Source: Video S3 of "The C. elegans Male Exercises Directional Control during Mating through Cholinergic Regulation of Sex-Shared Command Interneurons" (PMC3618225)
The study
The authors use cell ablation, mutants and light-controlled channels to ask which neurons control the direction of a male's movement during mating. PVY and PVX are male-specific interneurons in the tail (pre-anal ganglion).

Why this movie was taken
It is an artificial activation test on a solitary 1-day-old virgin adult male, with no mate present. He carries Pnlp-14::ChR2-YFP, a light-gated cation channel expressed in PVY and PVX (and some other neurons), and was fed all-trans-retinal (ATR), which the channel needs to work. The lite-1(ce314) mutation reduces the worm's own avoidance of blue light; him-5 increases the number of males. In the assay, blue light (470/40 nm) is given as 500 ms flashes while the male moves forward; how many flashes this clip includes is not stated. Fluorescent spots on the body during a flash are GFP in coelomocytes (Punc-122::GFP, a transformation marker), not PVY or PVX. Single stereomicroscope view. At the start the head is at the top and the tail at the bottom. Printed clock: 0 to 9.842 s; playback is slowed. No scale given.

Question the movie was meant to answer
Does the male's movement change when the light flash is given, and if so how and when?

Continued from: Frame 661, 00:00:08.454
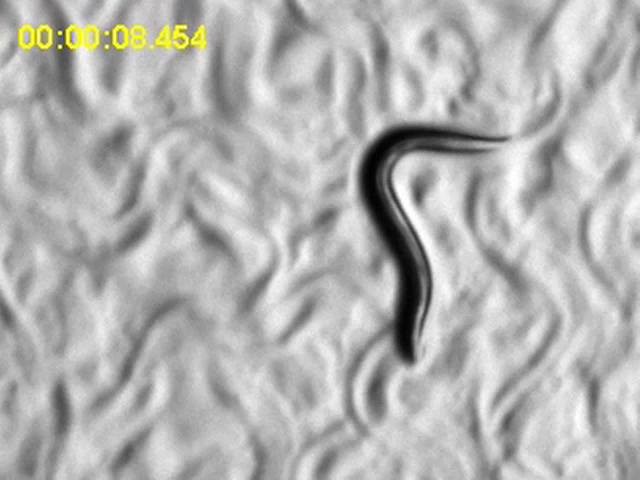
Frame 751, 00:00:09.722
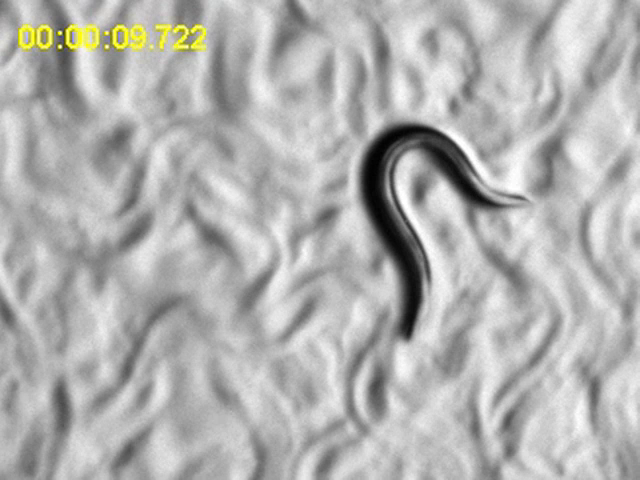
The male backs on in the dark, stalls and returns to forward crawling, so his second response ends much like the first. His head and tail keep retreating until about 8.88 s, the tail curling into a hook as it leads. By 9.06 s both ends have edged forward. The reversal thus outlasts the light by roughly 0.5 s, again longer than ChR2 current should last. AVA and A-type activity probably persists briefly before AVB and B-type drive recovers.

From 9.06 s his head bends off the old groove, turning the large, nearly fixed bend into a hairpin. It then swings to the opposite side by 9.72 s, so the rhythm resumes without an omega turn. The straightened tail follows at about his pre-flash pace.

Two flashes, each followed by a delayed, transient reversal, make a light-driven switch convincing. This clip, lacking an ATR-free control or PVY/PVX ablation, cannot assign it to those neurons alone.

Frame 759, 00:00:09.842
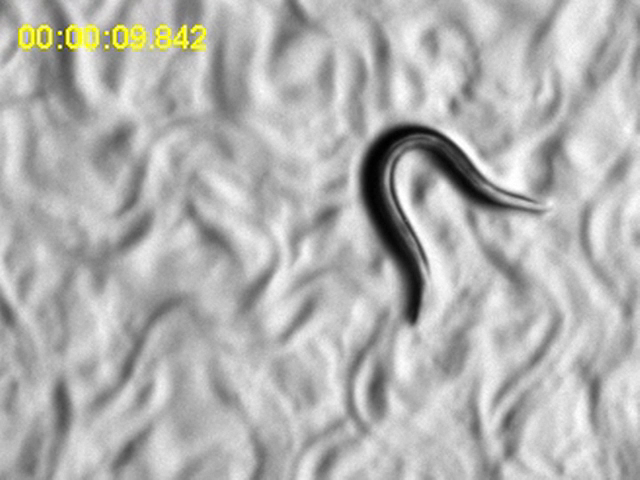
The male is still crawling forward in the dark as the clip ends, about 0.8 s after his second reversal gave way. In 0.12 s his head advances about 5 to 6% of a body length and his tail about 4%, at least his pre-flash pace. The hairpin stays almost fixed on the agar while his body slides round it, so the wave runs head to tail. His head tip angles slightly back from its last swing, easing the neck curve, probably as head muscle activity shifts sides. AVB and B-type drive has probably recovered fully, with AVA quiet again.

Together, the two trials show a brief switch rather than a lasting change of state: each half-second flash turns forward crawling into backing after roughly 0.12 to 0.24 s, and forward movement returns soon after the light ends. Backing without a mate fits PVY and PVX driving the backward command circuit, but this clip alone cannot separate them from other nlp-14 cells or residual light sensing.

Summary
The male crawls by passing dorsoventral bends along his body: head to tail for forward movement, tail to head for backing. From other work, AVB and B-type motor neurons support forward movement, AVA and A-type motor neurons backing. He crawled forward until the first flash, marked by coelomocyte GFP from between 1.630 and 1.691 s until 2.113 s. He nearly stalled at 1.812 s and was backing by 1.872 s. Backing continued in the dark to about 2.7 s, and forward movement returned by 3.02 s.

He then ran forward for nearly 5 s, faster than before the flash, through two plate movements, without reversing. The second flash began near 7.91 s; he was backing by 8.091 s, the light ended near 8.39 s, backing lasted to about 8.88 s, and forward crawling returned by 9.06 s. ChR2 in PVY, PVX and other nlp-14 cells probably recruited AVA each time, with AVB regaining control afterward. In other work PVY and PVX are cholinergic and send output to AVA [PMC7609048]. No neuronal activity was recorded.

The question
Yes. Each flash turned forward crawling into backing after roughly 0.12 to 0.24 s; forward movement resumed about 0.5 to 0.9 s after the light ended. The movie answers whether, how and when his movement changes clearly for this male: 1.630 to 2.113 s and 7.850 to 8.333 s show the switches, 2.174 to 3.442 s and 8.454 to 9.722 s the recoveries. Two matched responses, with none between, make chance unlikely. On cause, this clip alone is limited, but its companion control, a male of the same genotype grown without ATR, keeps crawling forward through two flashes. That argues against residual light sensing, although it is one male. Other nlp-14 cells remain possible without PVY/PVX ablation. With no mate present, partner contact is not needed for this response.

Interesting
1. Backing outlasted each flash by roughly 0.5 to 0.6 s, longer than ChR2 closure should take. AVA or PVY/PVX may hold activity briefly, or the output may simply decay slowly: in other work, muscle carrying a ChR2 variant took about a second to relax after light-off [PMC5794093] (the outlasting is clear, its source a guess). Vary flash length while imaging calcium in these cells, or silence AVA at light-off.

2. Backing during the flash was roughly twice as fast as his forward crawl. Strong, synchronous drive may recruit A-type motor neurons beyond normal levels, or male backing may simply be fast (fairly sure of the difference, unsure of the cause). Track speed across light intensities and compare with spontaneous and mating reversals.

3. Each return to forward movement came with a deep head bend off the old track, without an omega turn. Reversal and turning circuits may be partly coupled (tentative: two trials, and a similar deep bend near 7.1 s followed no reversal). Score head bends after many flashes and unstimulated runs, then ablate turning neurons such as RIV or SMD.

